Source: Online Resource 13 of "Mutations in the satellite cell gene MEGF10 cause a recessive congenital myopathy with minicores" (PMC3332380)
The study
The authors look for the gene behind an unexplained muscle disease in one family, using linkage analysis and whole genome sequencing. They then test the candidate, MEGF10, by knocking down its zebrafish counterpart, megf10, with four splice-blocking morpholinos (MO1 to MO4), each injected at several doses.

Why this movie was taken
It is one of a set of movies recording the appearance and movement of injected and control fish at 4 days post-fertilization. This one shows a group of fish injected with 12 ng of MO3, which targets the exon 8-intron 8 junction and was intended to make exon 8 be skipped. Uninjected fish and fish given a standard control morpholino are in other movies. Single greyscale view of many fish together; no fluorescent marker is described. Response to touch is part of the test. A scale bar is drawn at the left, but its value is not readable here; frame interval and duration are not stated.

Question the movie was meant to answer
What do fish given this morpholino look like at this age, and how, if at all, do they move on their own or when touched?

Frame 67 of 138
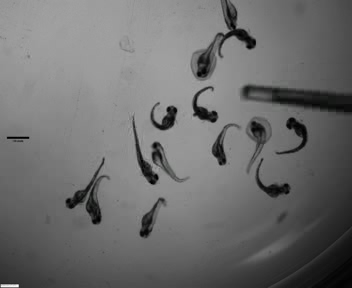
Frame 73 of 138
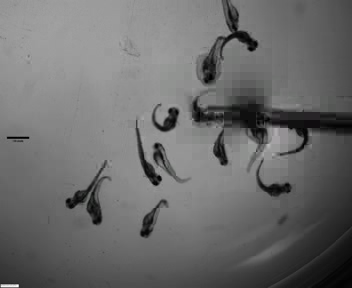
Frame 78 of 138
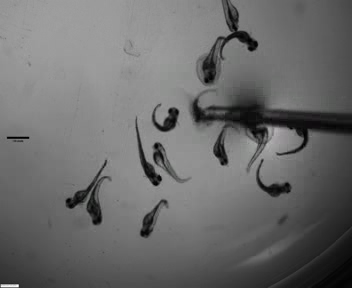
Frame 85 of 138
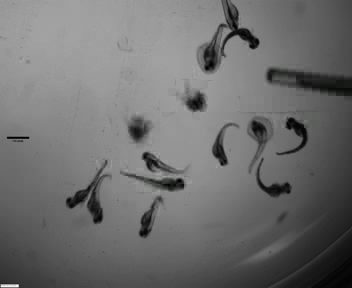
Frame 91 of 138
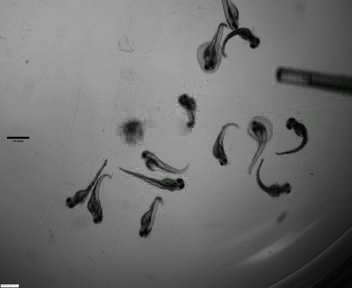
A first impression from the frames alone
The central larva's bend reverses handedness and sharpens, so it is not one fixed planar curve. Seen: to frame 70 the larva is a smooth C; traced head to tail, the curve runs clockwise. After the bout (97-130) the head points the other way and the tail rises from an angular mid-trunk kink; the same trace now runs counterclockwise. The body also looks paler and more side-on. A rigid in-plane curve can rotate but cannot change handedness. Inference: the larva rolled over, the bend is three-dimensional (a lateral and a dorsal component), or trunk muscle now bends it the other way and holds it. By 133-138, with another larva lying against it, the raised tail is no longer visible. This qualifies the notes' reading of a lasting resting deformity; they did not mention the flip.

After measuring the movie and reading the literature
A curled fish larva simply rolled over
One curled fish larva seems to bend the opposite way after a burst of thrashing, but the measurements fit the same fixed curl seen from another side after the fish rolled over.

The tests that would settle this, a side view of the same larva and its shape under anaesthetic, cannot be run on this movie. What follows concerns one larva and one event.

A larva injected with 12 ng of MO3 rests as a smooth C, thrashes when touched, and comes to rest apparently bent the other way. That is really in the pixels. Traced from head to tail the midline turns clockwise by 169-178 degrees before the bout and counterclockwise by 146-157 degrees in 6 of 6 frames measured after it. A second larva that spun in the same bout stays clockwise, and a resting neighbour keeps its shape.

The reasoning attached to it is only half right. Rolling over is the best explanation. But a roll also reverses the apparent handedness of a flat, fixed curve, just as a letter C reads backwards from behind the page. So the reversal does not show that the larva 'is not one fixed planar curve'. Treated as a rigid flat wire and allowed to turn over, the frame-72 midline reproduces three of three later outlines to 0.5-0.7 px; if it may not turn over the misfit is 5-6 px. Letting the flat curve start tilted to the camera does not improve the fit. Foreshortening of a smooth curve is enough to give the angular kink.

A second sign favours a roll over muscle bending. The projected body shortens from 48 to about 40 px, mostly while the larva lies still (43.4 to 39.7 px from 102 to 126, then 40.7 at 131). A nearly straight larva that was also swung round keeps its length, 60.4 to 60.3 px. The later view also looks side-on, with a pale ventral strip.

There are points against. The wire fit is forgiving: another larva's curve, turned over, fits at 0.94 px. Four images cover the bout, the roll itself is blurred, and there is no depth. A twisted curve was not fitted. If the views are truly dorsal and then lateral, the bend plane must be oblique; this is inference. Re-bending combined with a roll is not strictly excluded.

The reversal is absent in 4 of 4 other morphant movies: by trace in MO1 and two MO2 movies, by eye in two MO4 larvae. The control-morpholino fish is straight and cannot be tested.

The source paper reports tail curvature and spinning in place for this movie, not rolling, and its gel shows MO3 only at 6 ng. Side-lying, curved, circling larvae are known from manganese treatment. This is an ordinary change of view. It leaves the reading of a lasting resting deformity intact, and only warns that bend side and sharpness in a single top view depend on how the larva lies.

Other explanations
(1) Trunk muscle bends the body the other way and holds it: about 6%. In plane it predicts an unchanged midline length; the length fell about 17%. 0 of 4 other morphant movies show it. Active bending plus roll is not excluded. (2) A truly non-planar (twisted) bend, as the first reader's title requires: about 7%. Letting the planar curve start tilted gave no better fit (0.53 vs 0.53 px at 108; 0.62 vs 0.62 at 120; 0.70 vs 0.69 at 126), so it is not required; a twisted curve was not itself fitted, so it is not ruled out. (3) Identity swap: about 1%; positions are continuous and the second larva keeps its own tight clockwise curl. (4) Compression artefact: about 1%; the changed shape holds over six distinct images from 97 to 131, while neighbours are unchanged.

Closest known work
Nearest in posture: PMC4213728 (opened): manganese-treated zebrafish larvae float on their sides, have curved spines and swim in circles; same combination of side-lying, curvature and circling; different cause, no bend handedness across a roll in the passages read. PMC3332380 (source; opened): same larvae; curled tails and spinning in place; no roll. PMC7645368 (opened): smyhc1 mutants with larval notochord kinks, adult null mutants with spinal curves in both lateral and sagittal planes; another gene and adult skeleton; tricaine suppressed movement without normalising the kinks. PMC4539348 (opened): ca10a/ca10b morphants with curved bodies and abnormal swimming; no roll in the passages read. PMC7240301 and PMC10617989: openings only, curved body axis in sspo mutants and the Reissner fibre. What is left as new: only that one MO3 morphant's apparent bend side reversed in a single top view across one bout; the searches' openings (20-22, 28, 29, 36) do not report that.

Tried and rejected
First automatic skeleton trace was threshold-sensitive, sometimes ran into the fleck or the wrong larva, and once gave the wrong sign after the bout (131 and 97 at threshold 0.86); replaced by least-cost midlines between marked head and tail. The second larva's 'before' trace failed in checks and was redone; a check fits that start from 'second72' and the wrong-animal fit of a check are discarded. In a check the traces of the 'top' larva (merged with its neighbour) and 'bystander_lowerR' (hit a dish mark) are wrong and discarded. The wrong-animal fits in a check show only modest specificity. The idea that reversal is general among spinning morphants was rejected. Paleness was not used as evidence: mean darkness fell only from 0.65 to about 0.61, which a change of view or focus would give. The tail's disappearance at 133-138 is not interpretable: another larva overlaps it.

